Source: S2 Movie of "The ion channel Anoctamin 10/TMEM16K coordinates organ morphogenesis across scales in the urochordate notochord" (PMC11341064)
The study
The authors use notochord-specific CRISPR/Cas9, drugs and live imaging in embryos of the sea squirt Ciona intestinalis to test what the transmembrane protein Ano10 does in the notochord, a midline organ of 40 cells that forms a tube.

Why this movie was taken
It is one of a set of three (apparently negative control, Ano10 CRISPR and rescue) covering the period of tubulogenesis. This one is an Ano10 CRISPR embryo. For this part of the study Cas9 was driven by the later-acting carbonic anhydrase promoter, so that earlier development would be less affected; the caption does not restate this. Green: hCD4-GFP, labelling the plasma membrane of notochord cells. Magenta: Caveolin 1-mCherry, previously reported to be enriched at the apical/luminal domain. Confocal time lapse, one panel, probably maximum projections, anterior to the left. 17 frames; the printed clock runs from 00:00:00 to 08:00:00, apparently hours:minutes:seconds, so about 30 min per frame. No scale is given.

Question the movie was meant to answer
How do notochord cell shape and the distribution of the two markers change over the tubulogenesis period in an Ano10 CRISPR embryo?

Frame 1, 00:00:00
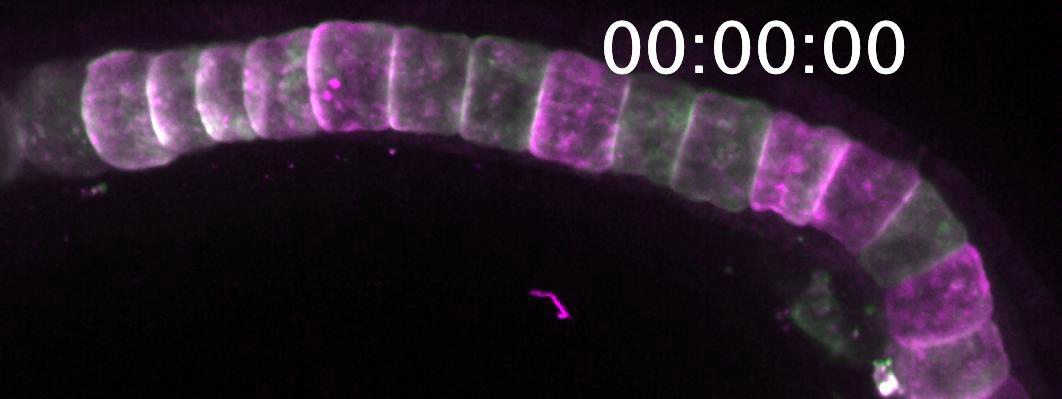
The notochord here has finished intercalating and stands as a single file of cells, before any visible lumen. In *Ciona*, 40 post-mitotic notochord cells normally line up like stacked coins and lengthen into drums. Each then builds apical domains in the middle of its anterior and posterior faces, where it meets its neighbours. Fluid collects between the paired apical faces as separate extracellular pockets. The cells then flatten and crawl along the surrounding sheath, and the pockets join into one tube that stiffens the tail.

The experiment asks which of these steps need Ano10, a protein of the anoctamin family, which includes ion channels and lipid scramblases. Late Cas9 expression should leave earlier intercalation largely intact, and the orderly file fits that.

The cells, about fifteen clearly visible along the bent tail, are squat drums, wider than long: most are about 0.6 to 0.75 times as long as wide, and several anterior ones only about half. Axial lengthening is therefore still incomplete. hCD4-GFP outlines intact, gently curved or flat cross-walls with no dark pocket between them. Caveolin 1 lies diffusely, in puncta and along whole cross-walls, without a consistent central focus, so an apical domain is not yet evident. Its level differs sharply between neighbours, probably from mosaic inheritance of the electroporated DNA; neither marker shows which cells have lost Ano10.

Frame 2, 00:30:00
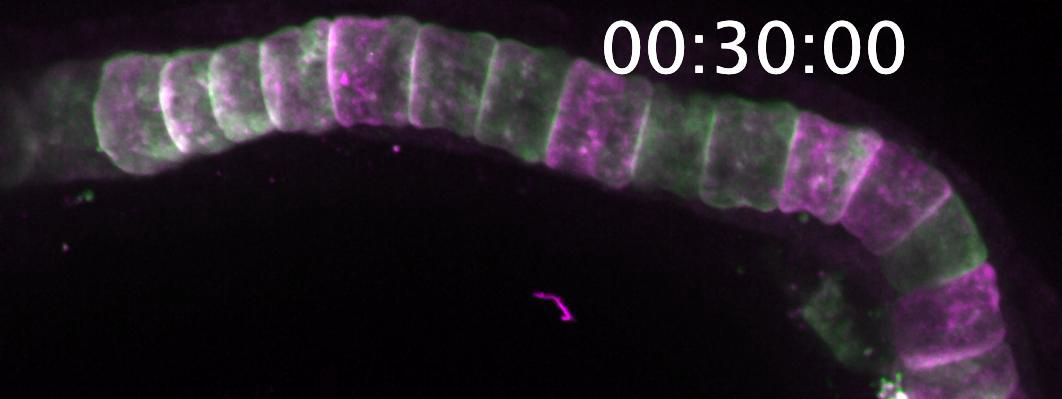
The notochord is still in its pre-lumen phase, and the cells changed little in half an hour. The same cells keep their neighbours and drum shapes. Boundaries in the posterior part of the trunk-side row have moved slightly farther than those at the anterior end, so the row may have lengthened by a few percent with no clear loss of diameter. Embryo drift or a change in tail curvature could produce the same shift, so I would not call it elongation yet.

Cross-walls remain continuous, with no pocket opening between them. Caveolin 1 is still in shifting cytoplasmic puncta, probably vesicles in traffic, and along whole cross-walls rather than gathered at their centres, so stable apical domains are still not visible. hCD4-GFP looks somewhat stronger along the cell borders, probably because the reporter is still accumulating at the membrane. This early, the absence of lumens cannot be blamed on Ano10 loss; a control at the same stage might look alike.

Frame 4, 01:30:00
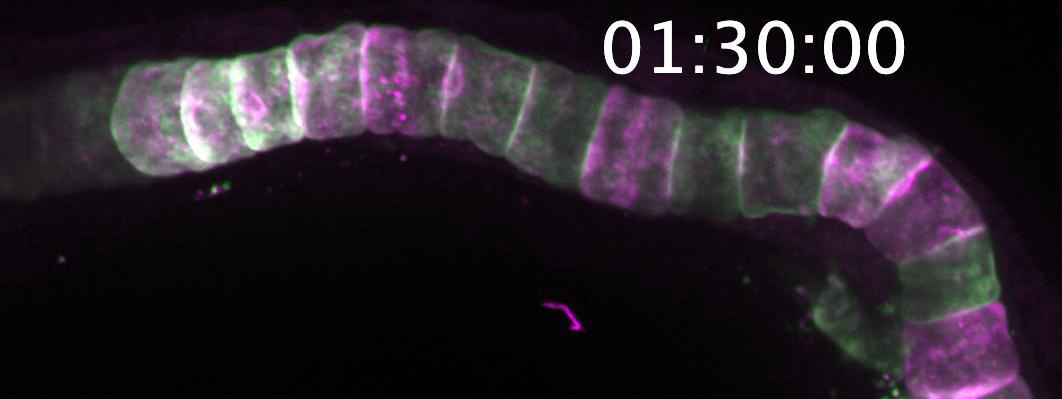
The notochord cells have begun to polarise, and the first lumens are probably opening, only at some junctions. At the face between the second and third clearly visible anterior cells, Caveolin 1 first gathered into a solid central patch, then became a ring with a dimmer middle. That order fits membrane traffic building an apical domain, followed by fluid separating the paired faces. Farther back, a cross-wall has split into a small Caveolin 1-lined lens, the clearest pocket. A tilted apical disc, or a vacuole just inside one cell, could also give the ring.

Most other cross-walls stay closed, so the onset is uneven. Larger Caveolin 1 puncta in one anterior cell may be cargo vesicles, but their destination is not visible.

The row has lengthened by roughly another 3% with little change in diameter, making slow elongation more plausible, though bending may contribute. Lumen initiation is therefore apparently not abolished in this embryo, but mosaic editing prevents assigning these junctions to Ano10-deficient cells.

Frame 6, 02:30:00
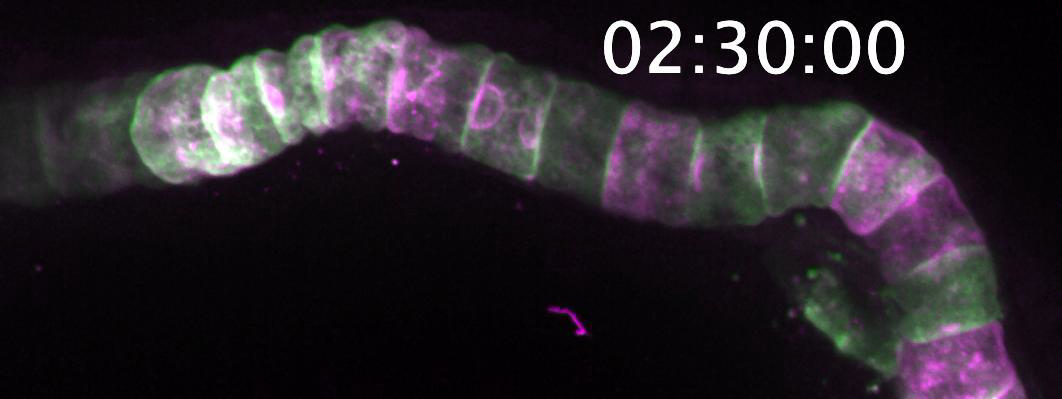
The notochord is opening apical pockets and recruiting more junctions, but the row has stopped lengthening. The best-developed pocket, on the rear face of the cell with large puncta, has swollen from a small lens into a Caveolin 1-lined dome, mostly in the first half hour. A second has appeared on the next cross-wall back. Both bulge into the cell that lies between these two cross-walls, while the hCD4-GFP cross-walls stay fairly straight. One-sided fluid pressure against a softer cortex could produce this, as could an internal vacuole; normal pockets are typically biconvex. The front face of the puncta-rich cell also gains a Caveolin 1 patch, and farther back Caveolin 1 is concentrating centrally on closed cross-walls, so polarisation continues asynchronously.

The anterior junction that formed a ring is now a compact, filled lens, which weakens my reading of it as an opening lumen. My slow-elongation reading also fails here: the trunk-side row is unchanged or slightly shorter, and its anterior cells bulge between indented junctions. Local contraction or compression by bending could explain that. Without the control, neither feature can be assigned to Ano10 loss.

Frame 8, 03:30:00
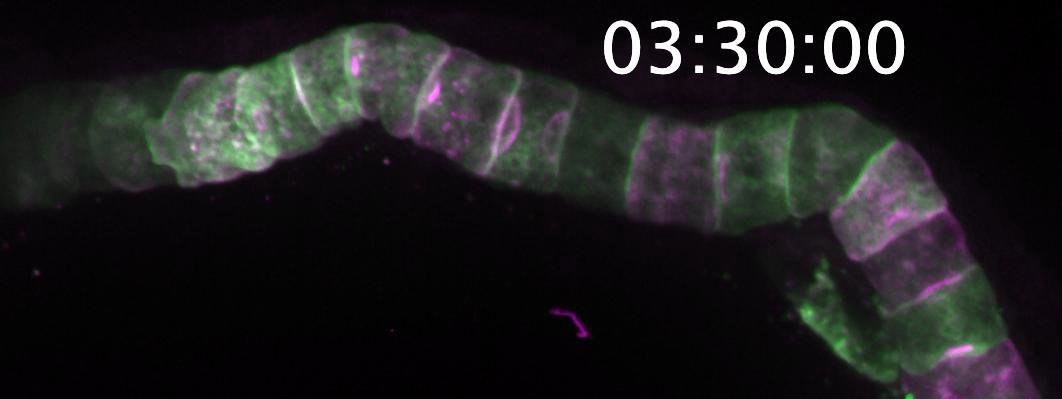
The notochord is refining its apical domains, but its pockets are not enlarging steadily, and one cell has begun to spread. The most anterior bright cell, until now rounded, loses its smooth front, pushes a blunt, jagged process over its dim neighbour and becomes about a third longer. This could be active crawling, as normal notochord cells do later, or passive stretching as the file behind shifts tailward.

Near the anterior bend, Caveolin 1 has condensed into short, bright central foci on two cross-walls as its diffuse signal fell. This fits delivery or retention at the apical face; bleaching could dim the background but would not create the foci.

The best-developed pocket has narrowed from a dome to a slim lens, and its partner remains shallow. In the tail, a domed pocket opened within half an hour, then flattened into a bright bar. Leakage, reabsorption or squeezing could prevent fluid accumulation, although tilting of the apical disc could mimic collapse. Farther forward, one cross-wall lost its Caveolin 1 enrichment, so early domains may be unstable.

The row behind the spreading cell shows no convincing elongation. Its anterior bulges became more marked, then largely smoothed while the bend remained, favouring transient contraction or compression. Whether this pocket instability reflects Ano10 loss needs the control.

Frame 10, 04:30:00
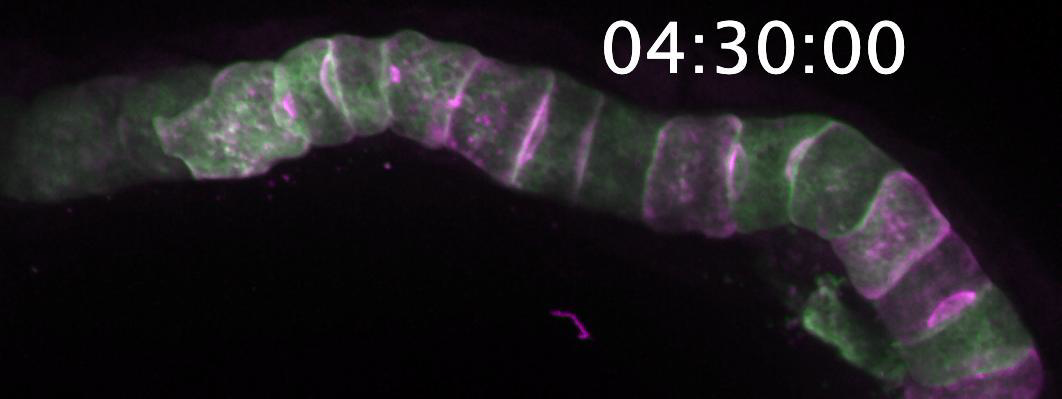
The notochord is still making apical pockets at new junctions, but they do not grow on or meet. Two cross-walls before the posterior bend gain Caveolin 1-lined lenses, one on a previously straight hCD4-GFP boundary. A similar lens opens near the anterior bend, and a compact Caveolin 1 focus forms in front of it. Meanwhile the best-developed older pocket and its partner flatten onto their cross-walls. One bright tail bar reopens and stays open; another loses its strong focus.

Apical delivery therefore appears to continue, while net fluid retention or expansion is poor. Secretion, leakage or mechanical squeezing could each be limiting, though tilted discs could mimic opening and closing.

The most anterior bright cell keeps spreading. It gains roughly another third in length, to nearly twice its starting length, and its tapered, jagged front overlaps the dim cell ahead. Such an irregular advancing edge suggests crawling along the sheath more than contraction or tilt, though stretching by the moving file is possible. The row between the two bends instead shortens by roughly 5–7%, by contraction, axial compression or changing tilt. One spreading cell does not amount to whole-notochord elongation. An Ano10 cause still needs the control.

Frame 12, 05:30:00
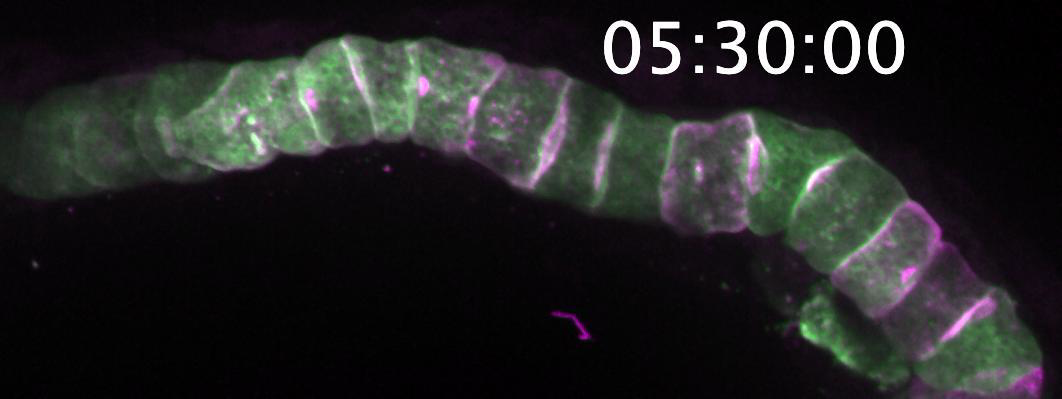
The notochord keeps its apical domains, but its pockets still do not hold their volume. Two pockets, at the posterior bend and farther down the tail, swell into Caveolin 1-lined domes in the first half hour, then both flatten to slim crescents. This shared timing suggests a common cause, such as axial squeezing or altered tilt as the tail moves, more than independent leaks. The lens near the anterior bend has also closed and stayed closed.

Polarisation continues. In the strongly Caveolin 1-labelled cell just past the posterior bend, a new Caveolin 1 focus forms at its rear face and compacts as the cell's puncta thin out, consistent with vesicle delivery or with gathering from the cross-wall. Two anterior foci persist and one disperses then re-forms, so my "unstable domains" reading now fits pocket shape better than apical identity. Two mid-row cross-walls gain slightly thicker, Caveolin 1-rich lenses.

The most anterior bright cell tapers further over its dim neighbour and lengthens by roughly another tenth, so its spreading is slowing. No pockets merge, and the row between the bends does not lengthen. Ano10's contribution still needs the control.

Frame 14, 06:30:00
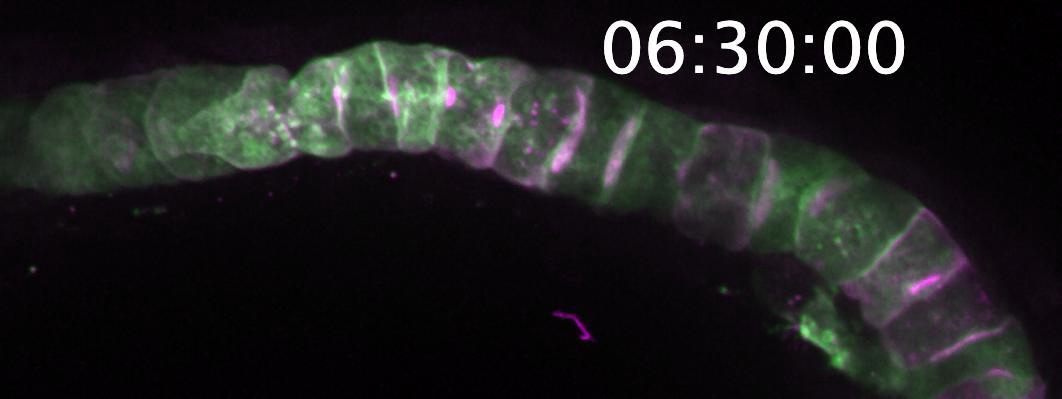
The notochord keeps maintaining apical domains, but most of its pockets inflate and collapse within about half an hour instead of growing. At the posterior of the two mid-row lenses, Caveolin 1 outlines a large half-moon bulging into the cell in front, then returns to a slim lens. The neighbouring lens, at that cell's other face, does the reverse, thinning to a line and then thickening. The pocket near the posterior bend domes again, but now behind its cross-wall instead of in front, before flattening; a changed tilt explains that switch more easily than refilling.

The opposite behaviour across one shared cell weakens my idea of a uniform axial squeeze. Local pressure changes or leaks now seem as likely, although cell tilt and focal depth could contribute, as mid-row signal dims.

Apical identity lasts better. The focus formed earlier behind the posterior bend lengthens into a bar, suggesting apical expansion or a turned disc. The anterior cross-wall whose lens closed regains a Caveolin 1 focus, and a tail cross-wall farther back regains a bar. A brief patch at the front face of the cell just past the bend disappears. Among the dim anterior cells, a faint Caveolin 1-lined pocket is just visible.

No pockets join, and the row does not elongate; linking this to Ano10 still requires the control.

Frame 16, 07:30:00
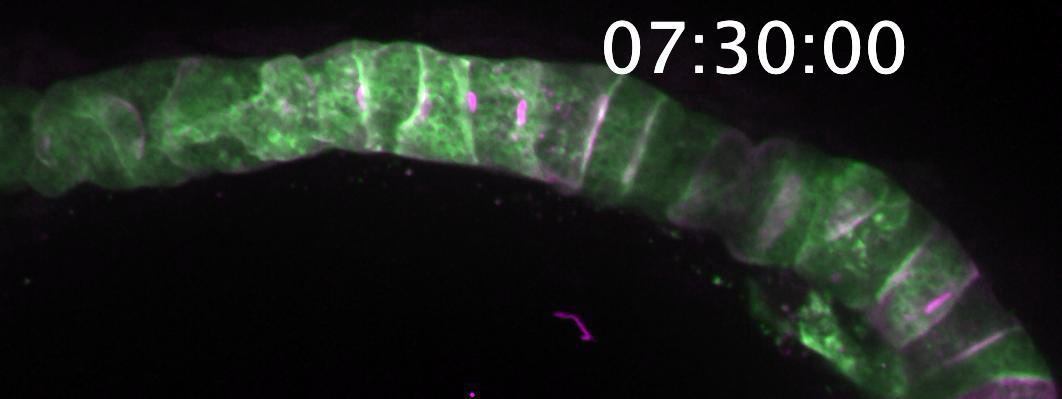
The notochord keeps its apical domains, and for once a pocket enlarges without collapsing. Between two dim cells near the trunk, the faint pocket seen earlier grows over the hour into a Caveolin 1-lined half-moon spanning roughly half the notochord's width, so lumen expansion is impaired unevenly, not everywhere.

Both mid-row lenses instead thin to straight, Caveolin 1-lined lines within the first half hour and stay thin. Because they now flatten together, the reciprocal exchange across their shared cell that I inferred earlier is not a consistent pattern. The two pockets before the posterior bend broaden and remain broad, although the neighbouring cells deform and become indented, so tilting of the apical face could mimic swelling. hCD4-GFP-bright vesicles become conspicuous in the cell behind them, perhaps internalised membrane.

The two compact anterior foci persist, one slightly longer along its cross-wall. The focus in front of them fades and reappears as that hCD4-GFP cross-wall bends sharply: its lower half swings anteriorly, widening the cell behind at its neighbour's expense. Unequal cortical tension or pressure could drive this, as could rotation. The most anterior bright cell now thins forward into a narrow process across its dim neighbour.

Spacing between these foci and the posterior pockets is essentially unchanged, so this is local reshaping rather than elongation. No pockets merge, and Ano10's role still needs the control.

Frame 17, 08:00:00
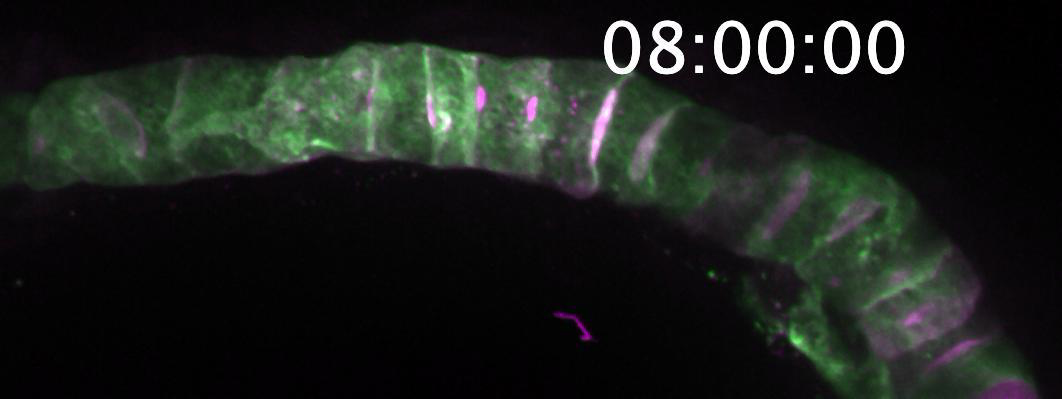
The notochord reopens flattened apical pockets but still does not convert them into a continuous lumen. Both mid-row junctions that had thinned to Caveolin 1-lined walls swell again, the posterior one into a half-moon. Fluid may refill persistent apical domains, although a shared change in cell tilt could widen both. The large pocket between the dim anterior cells stays open. The pockets before the posterior bend instead narrow as their neighbours' indentations smooth out, linking their earlier breadth to compression or tilting rather than lasting fluid gain. A small Caveolin 1 patch also appears at the front face of the cell just past the bend.

The sharply bent anterior cross-wall straightens within this interval, so I should treat that bend as transient. It now carries a condensed Caveolin 1 bar, beside a bright curl of hCD4-GFP, perhaps a membrane fold left by the recoil. The two compact foci behind it persist and become slightly more lens-like.

After eight hours most cells are still short drums; only the most anterior bright cell is long and spread. The row has not lengthened further, and no pockets have visibly merged. In a negative-control embryo of the same study, labelled cells had deeply curved apical faces by two hours and had flattened and spread by about three. Polarisation largely succeeds here while lumen expansion, joining and cell spreading falter. That contrast supports an effect of Ano10 loss, though one embryo each does not prove it.

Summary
The notochord is a file of cells that normally builds apical domains between neighbours, fills them with fluid, crawls and joins the pockets into a tube. Here the file is orderly and lumen-free at 00:00:00, its cells wider than long, with Caveolin 1 diffuse, in puncta and along whole cross-walls. Between 01:00:00 and 01:30:00 the first local Caveolin 1 enrichments and a small pocket appear. By 04:30:00 several junctions carry foci or lenses, and by 06:30:00 most visible ones have a discrete domain. Polarisation is therefore asynchronous but widespread.

Lumen growth is mostly not sustained. Pockets dome, flatten and sometimes swell again, often within half an hour, and none visibly merge by 08:00:00. One exception, between dim anterior cells, enlarges from 06:30:00 and stays open. Early lengthening of a few percent does not continue. The four-cell stretch starting with the puncta-rich cell shortens by about 10% in projection by 04:30:00, though tilt may contribute. Most cells stay short, but the most anterior bright cell spreads forward and becomes long and ragged. The process between polarisation and stable expansion, with cell spreading, appears to falter.

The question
The movie answers the descriptive question well. Caveolin 1 moves from a diffuse and cross-wall pattern (00:00:00) to central foci, bars and lenses (04:30:00 to 08:00:00). hCD4-GFP continues to outline separate cells, while its relative signal rises and becomes more textured anteriorly. Most cells neither flatten nor elongate persistently, and cross-walls still separate them at 08:00:00.

The companion movies give the contrast. In the negative control, which also starts as drums, Caveolin 1-rich apical faces appear by about 00:40:00 and are deeply curved by 02:00:00; cells flatten and spread irregularly along the notochord from about 02:40:00. The rescue embryo does the same by about 03:00:00. Initiation here is thus only modestly late, and the larger difference is what follows. This supports a requirement for Ano10 in lumen expansion and crawling. It does not show how: each condition is one embryo, starting stages may differ, edited cells are unmarked, and tail bending and tilt limit measurements of pockets and length. Slow development or imaging stress cannot be excluded for this embryo.

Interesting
1. Pockets change shape reversibly while their apical domains persist. Fluid may leak or be reabsorbed, or neighbouring cells may squeeze it out. One pocket switches sides of its cross-wall, so tilt explains part of this. I am moderately confident of the shape changes, less of volume changes. Faster 3D imaging with a luminal dye, and mild inhibition of myosin, could separate leakage, squeezing and tilt. Myosin is a plausible player: in other ascidian notochord work it positions apical domains and drives lumen growth (PMC13042197).

2. The most anterior bright cell nearly doubles in length between 02:30:00 and 04:30:00, gains a jagged anterior edge and later a thin process over its dim neighbour, while cells behind it stay short. This resembles the spreading cells of the control, so it may have escaped editing, or been stretched as the file slid tailward. My confidence in the spreading is moderate, in its cause low. An F-actin reporter in singly labelled cells, followed by genotyping, would test this.

3. The puncta-rich cell keeps large Caveolin 1 puncta from 00:00:00 to 08:00:00, although domains form at both its faces. The puncta could be apical cargo, stalled endosomes or overexpression aggregates. I am confident they persist, not of their identity. Rab11 and lysosomal markers, photoconversion and lower reporter doses could distinguish these.

